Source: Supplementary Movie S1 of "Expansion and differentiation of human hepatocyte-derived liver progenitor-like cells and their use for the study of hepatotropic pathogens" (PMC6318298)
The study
The authors isolate primary hepatocytes (PHCs) from normal human liver tissue, sort them by FACS to exclude CD24+ or EpCAM+ progenitor cells, and test how culture conditions affect the cells. Two media are compared: HGM (not spelled out in the text) and TEM, a 'transition and expansion medium' containing growth factors and small molecules.

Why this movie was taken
It shows PHCs kept in HGM; a companion movie shows PHCs in TEM. Cells were seeded at 20,000 per cm2 on Matrigel-coated 6-well plates, with medium changed on days 1 and 2. Time-lapse imaging ran from day 2 to day 8 of culture on a Lionheart FX microscope, one image every 20 min according to the methods. Single panel, greyscale transmitted light; no fluorescent marker is described for this movie. No clock or scale bar is visible in the first and last frames.

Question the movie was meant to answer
How do individual human hepatocytes behave in HGM over about six days, in number, shape, attachment, movement, division and survival?

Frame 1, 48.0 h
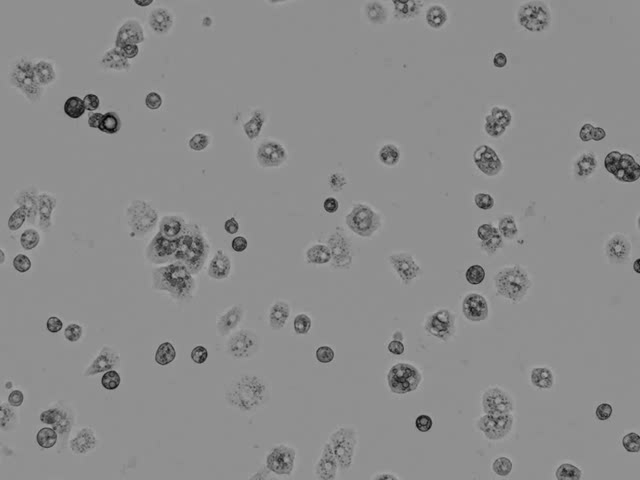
Hepatocytes normally sit in plates, held by cadherin junctions to their neighbours, sharing bile canaliculi and facing the sinusoidal matrix. They rarely divide, and many are binucleate or polyploid. Isolation strips away these contacts, so each cell has to grip the Matrigel through its integrins, spread by pushing out actin-rich edges, and find neighbours again, or else round up and die. The movie tests whether cells in HGM, the comparison medium to TEM, merely persist or also move, change shape and divide. Sorting out CD24+ or EpCAM+ cells makes a progenitor origin for any growth less likely.

At day 2 the cells have settled unevenly. Some have flattened into thin, granular cells with a pale central area, probably the nucleus, and a few have an angular or tapered outline, which indicates traction on the matrix. Many others remain compact, dark and round, so they have spread little; they may be weakly attached, injured or already dead, and one frame cannot separate these. So many round cells are unlikely to be mitotic, and none shows clear chromosomes or a cleavage furrow. Most cells are isolated, though a few touch in pairs or small clusters, the largest being a multicellular island of thick, granule- or vesicle-rich cells. The dark granules could be lipid droplets, lysosomes or other organelles.

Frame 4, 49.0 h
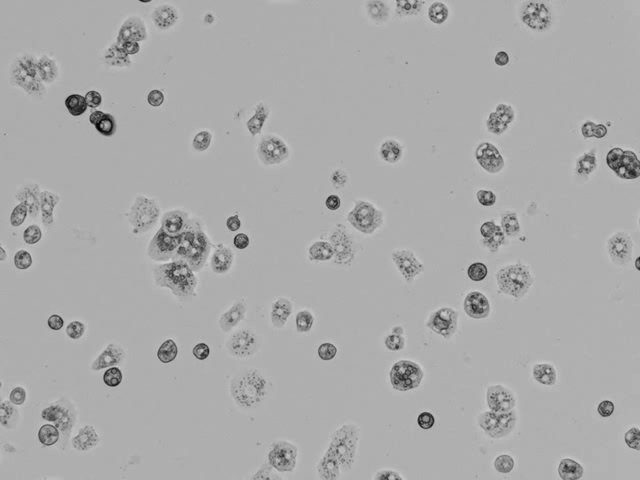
The attached hepatocytes are remodelling their edges while staying almost in place, as expected of cells still building integrin adhesions and testing the matrix with actin-driven protrusions. At the large island, one cell's outer margin sharpens into a thin projection toward the neighbouring single cell and nearly bridges the gap by 49 h. This could be an early step toward contact, but no stable junction can be inferred yet. The rounded cell on top of the island keeps the narrow pale fringe it had at 48 h, so it has probably begun to spread but makes no clear progress in this hour.

A small spindle-like cell becomes more drawn out, and one compact cell with a small bleb or attached fragment turns paler and less sharply rounded. That could be flattening, or loss of density through injury; its later shape should tell. At least some round cells may therefore still be capable of spreading. Most others keep their shape, and I see no division or clear detachment. Within one hour, HGM supports edge activity but little migration.

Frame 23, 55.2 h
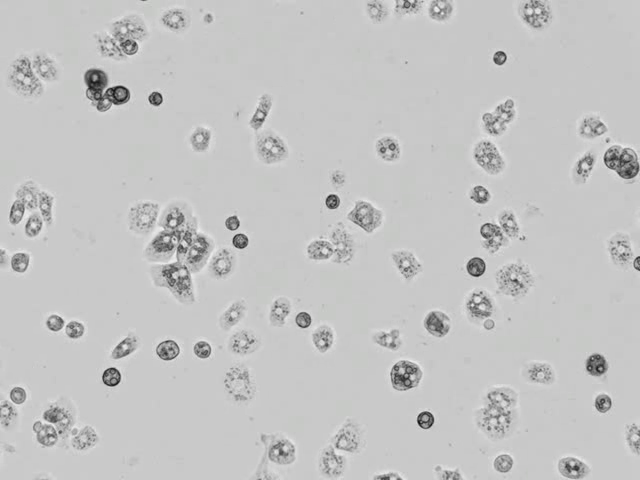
The hepatocytes are diverging: some gain a hold on the matrix while others lose it or die. Several compact cells flatten into thin, granular ones with clearer pale centres, including the cell on top of the island, which now has a broad lamella. The bleb-bearing compact cell also flattens, favouring spreading over injury. Integrin adhesions probably now let actin-driven spreading outpace cortical tension.

The reverse also occurs. Two angular cells retract into dark, smooth spheres, presumably through contractility or failing adhesion. Beside the loose dark cluster, a round cell blebs by 51 h, then within about an hour before 54.3 h shrinks into a dark, crenated body. This suggests apoptosis, though no death marker confirms it.

Near the lower edge, an elongated granular body resolves into two cells with a clear border. Without visible rounding or a furrow, neighbours separating seems likelier than division. A round cell newly in view near the right edge probably drifted in, so it is not evidence of proliferation.

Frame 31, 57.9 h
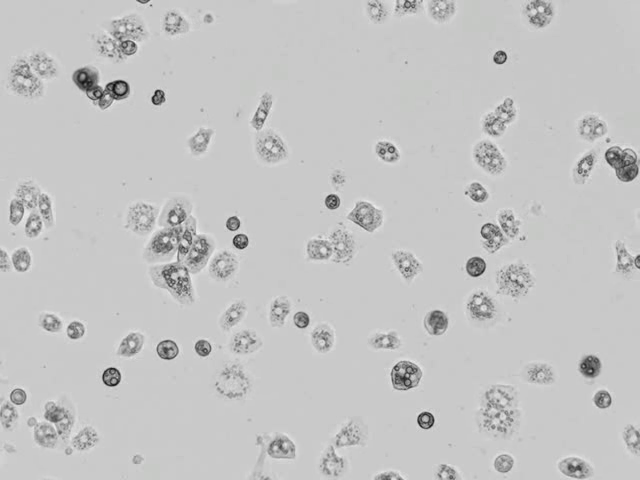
Spreading now outweighs retraction among the attached hepatocytes, and it includes cells that looked unpromising. Several isolated round cells flatten and turn more granular, probably as actin protrusion and new integrin contacts overcome cortical tension. Another cell draws its edge into pointed corners, suggesting traction at a few adhesion sites. Near the right edge, a spread cell tapers as it reorganises its edge beside a round neighbour, but a junction cannot be resolved.

The loose cluster does not share in this. Its large dark sphere shows a pale lobe on one side from about 57.6 h, but it stays thick and out of focus, swings around its neighbours, and had a similar lobe near 54 h. A bleb on a body that has not attached fits better than a lamella, so its viability remains open.

The crenated cell next to the cluster breaks up into distinct lobes and never respreads, which strengthens the apoptosis reading. The island stays together, its upper cell keeping its lamella. Attached bodies remain nearly in place and no cell divides, so HGM is supporting attachment and shape change rather than migration or growth.

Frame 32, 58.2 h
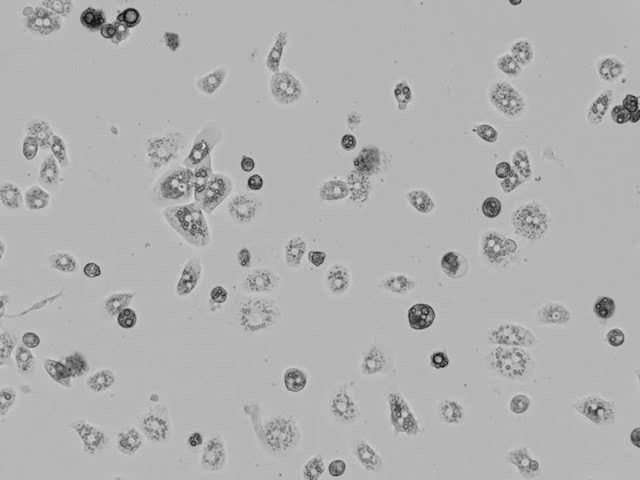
The hepatocytes change shape in both directions at once. The whole population is displaced together, so this is a repositioned field and not migration. After that displacement is removed, the cells have still changed about as much as they do over some six hours elsewhere in the first day, which suggests a longer pause than labelled, perhaps for a medium change. Rates here are unreliable.

One round cell below the island has flattened into an elongated, granular cell, and the island's upper cell stretches outward, probably as adhesion and actin protrusion continue. By contrast, the angular cell near the centre rounds up against its neighbour, and the one beside the long-tailed cell becomes compact, as if contractility outran adhesion.

Injury also appears: a smooth sphere becomes dark and knobbly and a spindle below the island shrinks to a small dark body, both probably dying, while two cells form pale blebs, one large, suggesting that membrane has separated from the cortex. The large sphere of the loose cluster now has a rough, knobbly outline, which also points to injury. The stacked pair shows a sharper gap between its cells, but without visible mitosis I would not call that division.

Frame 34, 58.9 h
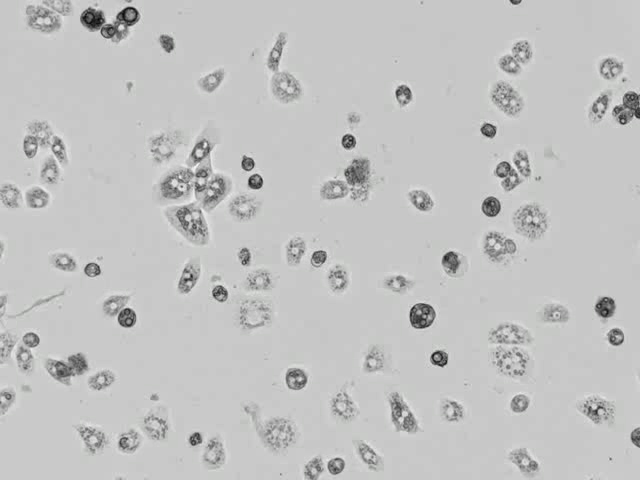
Cortical contractility now dominates in several loosely held hepatocytes, while the established cells keep their grip. Near the right-hand pairs, an elongated cell holds its pointed tip until 58.5 h, then becomes a compact, dark body by 58.9 h, probably because its last adhesions gave way under actomyosin tension. The dark cell above the central pair loses its pale skirt and shifts over its granular neighbour, covering part of it; this looks like retraction toward a remaining attachment, with no sign of fusion.

Blebbing takes different courses. The small cell in the upper centre draws in its lower protrusion and rounds up, and the cell near mid-field forms a sideways bulge that becomes a pale crescent on another side, as expected if the cortex repeatedly detaches and reseals. The large pale bleb persists, with granular cytoplasm crowded to one side, suggesting more lasting injury.

The island, its upper lamella and the stacked pair remain in place. No division is visible.

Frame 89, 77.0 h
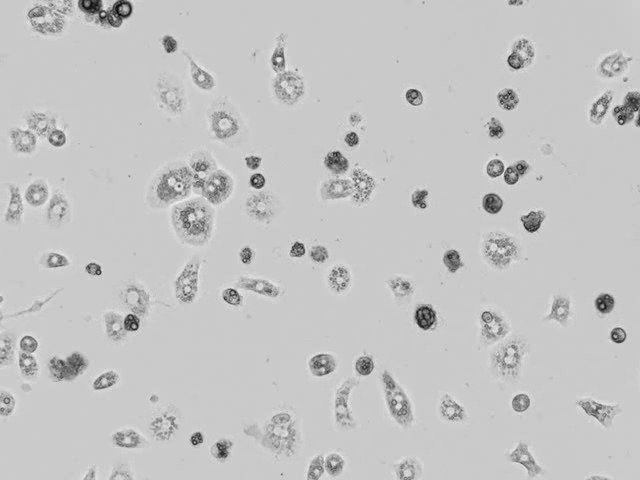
Some hepatocytes now migrate, while spread cells, not only round ones, start to die. The island's upper cell pulls away by about 65 h and respreads alone as a broad, granular cell; the thin cell beside it moves off the same way. The four remaining island cells tighten into a smooth-edged group with pale rims, probably holding through cell-cell adhesion. A thin, squarish cell below the island crawls about three cell widths past its neighbours. The near-stationary cells seen up to 58 h were therefore not incapable of moving.

Collapse is abrupt. A spread cell with two pale nuclei on the right is a dark, rounded body by 60.2 h and breaks into vesicle-like lobes by 62.8 h; the compact cell just below it fragments by 62.2 h. An oval central cell keeps its shape to 68.1 h, is a dark sphere at 68.8 h and is lobed by 69.4 h; another blebs by 74 h. A broad, flat cell on the right contracts to a dark remnant by 77 h, so spreading does not guarantee survival. The large smooth sphere also blebs, and the cell with the large bleb loses it, then shrivels. Apoptosis is likely, though unmarked. One dark sphere disappears by about 65 h, probably detached. No division is apparent.

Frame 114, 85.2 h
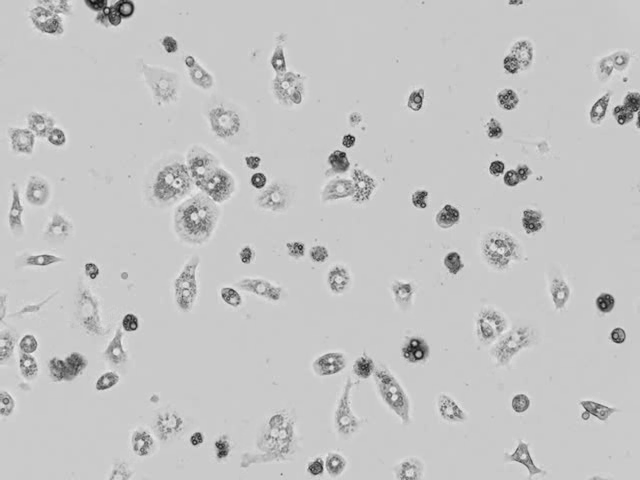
The population splits further: weakly held hepatocytes die in stages, while well-attached ones keep remodelling. A smooth sphere on the right throws out a large pale bleb by 78.3 h, shifts past its broad, spread neighbour, and by 81 h is lobed and vesicle-studded. With no spread edge, it was probably carried loose, not crawling. Cortical rupture from the membrane followed by fragmentation fits apoptosis, though lytic death is possible. A nearby round cell stays smooth to 82.3 h, then is crenated by 83.3 h, so the visible collapse is brief. The large sphere that had blebbed smooths out, fills with pale vacuole-like bodies and drifts, suggesting lost adhesion.

Motility persists on the left: a thin cell left of the island leaves its dark round neighbour, becoming elongated, while the cell it left draws out pointed processes. The four-cell island holds together, consistent with contact aiding retention.

A body near the far right edge resolves by about 85 h into two flat cells, each with one pale nucleus. It looks like a division but is not: two round cells already touched at that place at 48 h, flattened against each other, and now part without rounding or a furrow.

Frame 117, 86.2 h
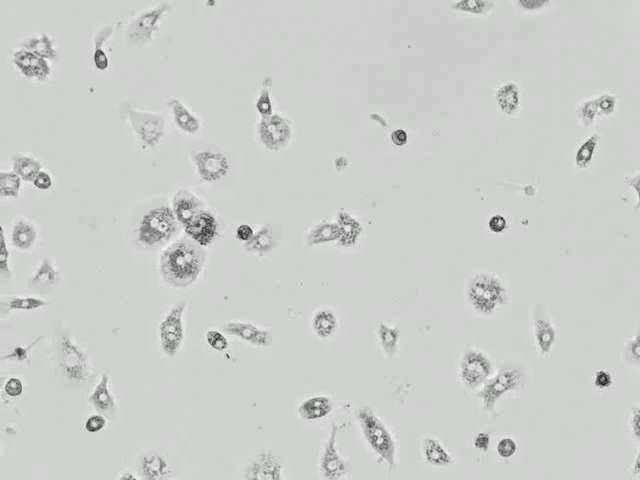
Weakly held hepatocytes and dead bodies are cleared almost all at once, revealing which cells really grip the Matrigel. By 85.6 h the field has moved as a whole and most dark, lobed or crenated bodies are gone, including the loose cluster, the dark cell over the central pair and the vacuolated cell, which leaves a faint residue. Fluid shear, probably from a medium change, fits better than so many simultaneous deaths, so this drop in number is not a death rate. Most spread cells and the four-cell island stay, although a tapered, blebbing cell on the right disappears too.

Some survivors then retract. The island's right-hand cell loses its pale rim and becomes dense with short spikes, probably pulling back from the matrix while holding its neighbours. A small upper cell rounds up, trailing thin retraction fibres by 85.9 h; a pale crescent lies beside it at 86.2 h. On the right, a small round cell becomes crenated, probably dying. No division is visible.

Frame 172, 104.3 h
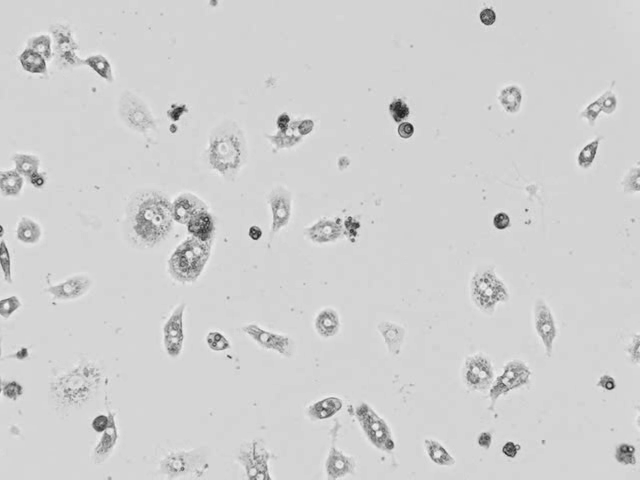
Spread hepatocytes keep dying one by one, while better-anchored cells flatten, crawl or regroup. In the central pair, the right-hand cell is intact at 88.5 h, contracts and throws out pale blebs by 89.2 h, turns dark and lobed by 92.2 h, and has split into separate round bodies by 95.5 h. This sequence strongly suggests apoptosis. Its neighbour stays spread and shows no clear uptake of the fragments. An elongated cell above the island is unchanged at 96.4 h and already broken up at 97.1 h, while the tapered cell on the upper central pair rounds into a dark sphere but stays attached.

Survivors remain motile. The thin cell beside the small dark sphere leaves it with a trailing tail, and cells at the upper left converge into a touching chain. The island's outer spikes give way to a smooth shared margin, probably as cortical tension is carried across junctions. Its dense cell's retraction was therefore not a step to detachment.

The crenated cell at the right becomes a small remnant with a refractile, pale-centred sphere by 91 h and then does not change for 13 h, which strengthens the reading that it is dead. No division is visible.

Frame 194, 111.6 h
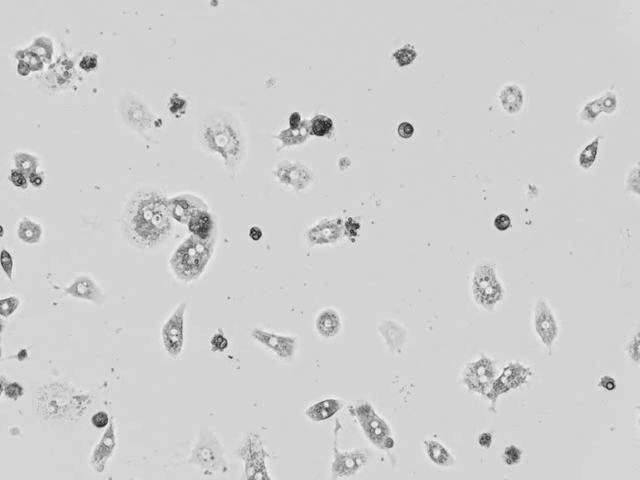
Death now reaches hepatocytes that have neighbours, so contact alone does not protect them. In the upper-left chain, the tapered end cell collapses into a dark ball between 105.7 and 106.0 h, and the cell next to it becomes vesicle-studded and ragged by 111.6 h; a third cell of the chain throws out a bleb from 108.3 h and is lobed by the end. In the left-hand trio, one spread cell turns into a dark shrunken body between 109.3 and 109.6 h, and the small vacuolated cell below the island crumples by 111.6 h. Loss of spread shape within about 20 min, against hours of stable adhesion before it, fits the execution phase of apoptosis, though no marker confirms it. The four-cell island stays intact.

The cell right of the island crawls behind a broad front, dragging a tail that shortens by 109.3 h, as expected of polarised protrusion with rear release. It then settles into a rounder, spread shape.

The dark mass beside the upper-centre cell is probably an arrival: by 108.0 h the lobed body farther right has vanished and another loose sphere seems to have shifted the same way, suggesting passive drift. That cell's pale oval bulge had already gone by 106.7 h, perhaps resorbed. No division is visible.

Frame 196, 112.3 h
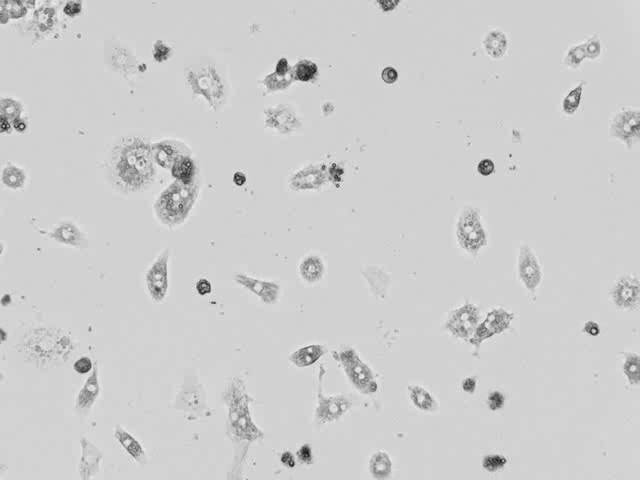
The surviving hepatocytes keep their hold, and the main change is at their margins. The whole field has been displaced together by 111.9 h, so cells entering below and to the right, and those lost at the upper left, say nothing about growth or death.

The thin cell beneath the upper-central cluster changes from a smooth oval to a ragged, spiky outline by 111.9 h and stays that way. The broad cell above the island also becomes more angular. Their edges are probably pulling back between remaining adhesion sites, although a focus change at the shift could exaggerate this. The crumpled, vacuolated cell below the island becomes a compact, round body, consistent with continued collapse after losing its grip.

Unlike at the 85.6 h clearance, the dark, lobed bodies stay beside their neighbours, so any fluid shear was too weak to dislodge them. The four-cell island stays joined, and no division is visible.

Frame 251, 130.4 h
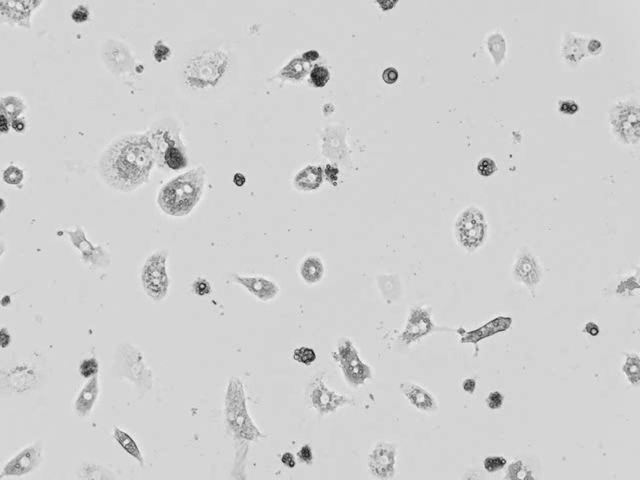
Cell-cell contacts now give way, even in the four-cell island. Its lower cell stays against the dense cell until 127.4 h, then separates by 130.4 h with a smooth, rounded margin, while the upper cell extends a thin lamella from about 124 h. Tension and protrusion have probably overcome the remaining junctions, so the cohesion I stressed earlier was not permanent. In the pair at the lower right, one cell crawls away, drawing out a fine tether, as its partner narrows into a dense rod; two existing cells part, so this is not division.

Death continues cell by cell. The smooth two-nucleus spindle below centre is intact at 125.4 h, dark and blebbing at 126.1 h and a lobed cluster by 126.8 h, consistent with apoptosis. In the upper-right pair one cell shrinks to a round body against its spread partner by 120.8 h, and the tapered cell below it also collapses by then; a spread cell near the right edge shrivels more gradually.

Two very thin cells migrate several nuclear widths, so motility persists. Coarser vacuole-like bodies in several survivors may reflect stress or lipid storage.

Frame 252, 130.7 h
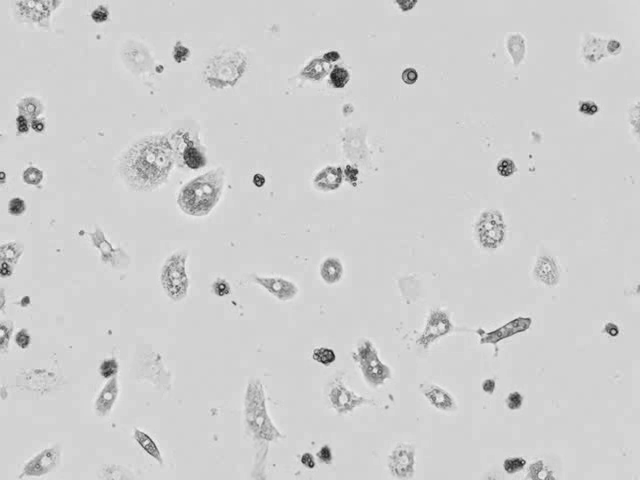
The surviving hepatocytes hold their state over this short interval, with no clear death, detachment or division. The whole field moves together, so the cells appearing along the left margin and those lost on the right are neither arrivals nor deaths.

The dark, lobed bodies keep their places beside their neighbours, including those on the upper-central cell, so whatever moved the field did not dislodge them, unlike the clearance at 85.6 h. The lower cell of the former island stays separate with its smooth, tapered outline, which suggests it has not quickly rejoined its neighbours. It contains two pale, round bodies, probably nuclei. Binucleation is common in adult hepatocytes and would not by itself indicate a recent division.

The fine tether in the lower-right pair also persists, so the parting cells remain mechanically linked or still have a trailing adhesion. The thin process below one spread cell on the right looks shorter, but the change is too slight to call retraction.

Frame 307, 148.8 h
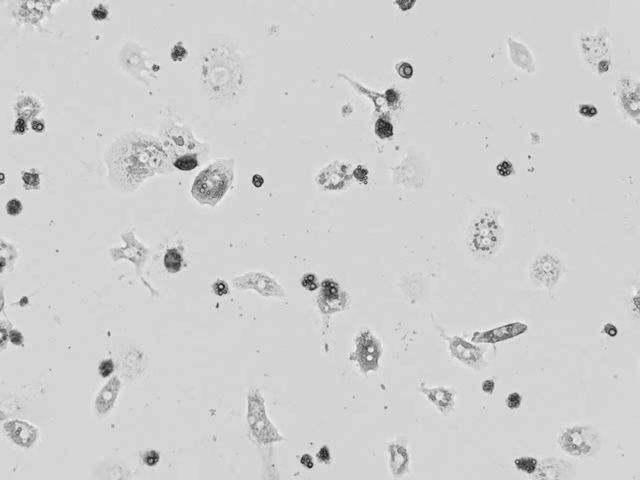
Surviving hepatocytes keep crawling while others die abruptly, so HGM continues to permit motility. The spindle cell near the lower edge has collapsed and blebs by 132.0 h. The smooth round cell near centre holds until 141.9 h and is dark and shrunken at 142.2 h, and the crescent-shaped granular cell stays spread to 144.9 h but is dark at 145.2 h. Collapse within about 20 min again suggests apoptosis.

Two migrating cells move with dead bodies attached. One, below centre, touches a lobed body by about 139 h, advances with it trailing a tail, and by about 147 h also comes up against the newly crenated round cell; the upper-central cell carries its two along. Surface adhesion probably explains this, as engulfment is not resolved.

The broad cell that left the island at about 65 h is changing differently: its granules thin out, and its nucleus roughly doubles in projected area between 130.7 and 148.8 h. Flattening could spread the nucleus, but DNA replication would also enlarge it.

The tethered cell at lower right returns to lie against its rod-shaped partner, so that separation was reversible. The island's lower cell remains apart, while its dense former neighbour compacts further. Coarser vesicles in several spread cells may reflect lipid storage or lysosomal stress. No division is visible yet.

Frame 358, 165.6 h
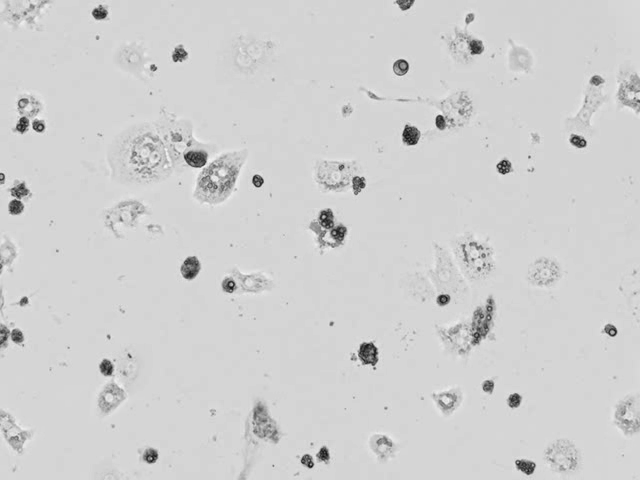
One hepatocyte enters mitosis, the first clear M phase in this HGM movie. The broad, thin cell that left the island days earlier, its nucleus already enlarged, pulls in its edges from 151.5 h, is a dense, smooth body at 152.1 h, and is cleft into two equal halves at 152.5 h. Both halves flatten again by about 154 h, each with its own pale nucleus. After about 156 h no border shows between them, and the two nuclei travel side by side as one thin cell. The furrow has therefore probably regressed, leaving a binucleate cell, as seen in human hepatocyte organoids, where furrows regress half an hour to 2.5 h after they form [PMC11090133]; a membrane too thin to see remains possible.

Other groupings come from movement. A very thin cell near mid-field carries a dark body from about 151 h, crawls several nuclear widths and lies beside two others by 165.6 h; another cell crawls in from the upper edge. The upper-central cell draws its tail into a long tether and leaves its larger dead body behind by about 160 h, which favours loose attachment over engulfment. The cell below centre keeps its direction with its two bodies, and its rear tether is gone by 165.6 h.

The spread cell with two probable nuclei collapses between 164.0 and 164.3 h, as the rod-shaped cell breaks into lobes, probably by apoptosis. The spindle near the lower edge contracts and darkens, an uncertain fate.

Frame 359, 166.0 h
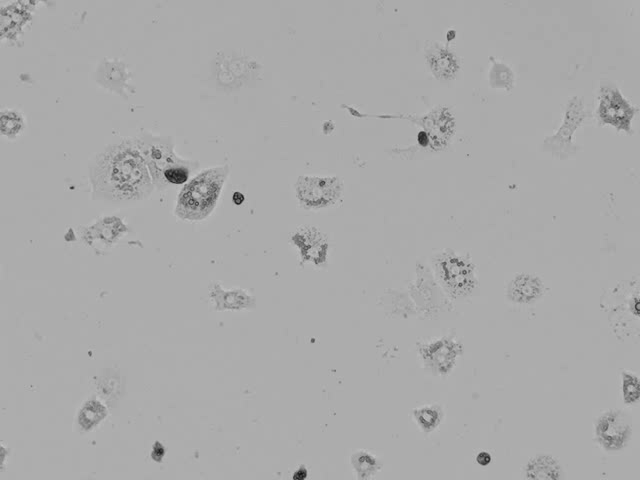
Loosely held dead bodies are cleared nearly all at once, exposing the hepatocytes that still grip the Matrigel. Between 165.6 and 166.0 h the whole field is displaced, and the crenated central cell, the rod-shaped dead cell and most dark spheres vanish while the thin spread cells stay. As at 85.6 h, fluid shear probably swept them away, though medium changes are described only for days 1 and 2. The drop is therefore not a burst of death, and a few dark bodies in new places are probably resettled.

The cell below centre loses both of its carried bodies, uncovering a continuous, spread cell with a thin fan-like edge and granules around a pale centre. This strongly supports surface attachment over engulfment. The rod's former partner also stays spread.

The contracted spindle near the lower edge is gone with its tail, so its contraction had probably weakened adhesion. The former island's dense cell holds on, as does the upper-central cell with its tether and one dark body. No division is visible.

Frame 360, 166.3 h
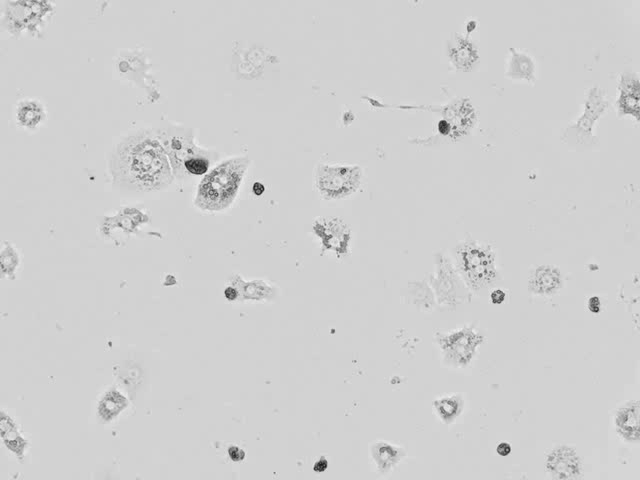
The spread hepatocytes keep their hold on the Matrigel, while loose dead bodies are still being redistributed over them. The whole field shifts together again, so cells gained at the left and lost at the right are neither arrivals nor deaths.

Dark, vesicle-studded bodies now lie against the thin cell below the former island, beside the large vesicle-rich cell on the right and in open space farther right, where none lay at 166.0 h. They most likely resettled from the medium, since no spread cell there has collapsed. The thin cell below the island had held a similar body on the same side until 165.6 h, so that part of its surface may be especially adhesive. Meanwhile the small body beside the ragged cell under the island is gone. This supports the reading that the 166.0 h drop was clearance, and shows how carried bodies can begin as chance landings.

The thin upper-left cell gains a round body at its margin and its lower process looks more beaded, which could be a bleb with early retraction or another settled fragment. The former island's cells and the upper-central cell's long tether persist, and no division is visible.

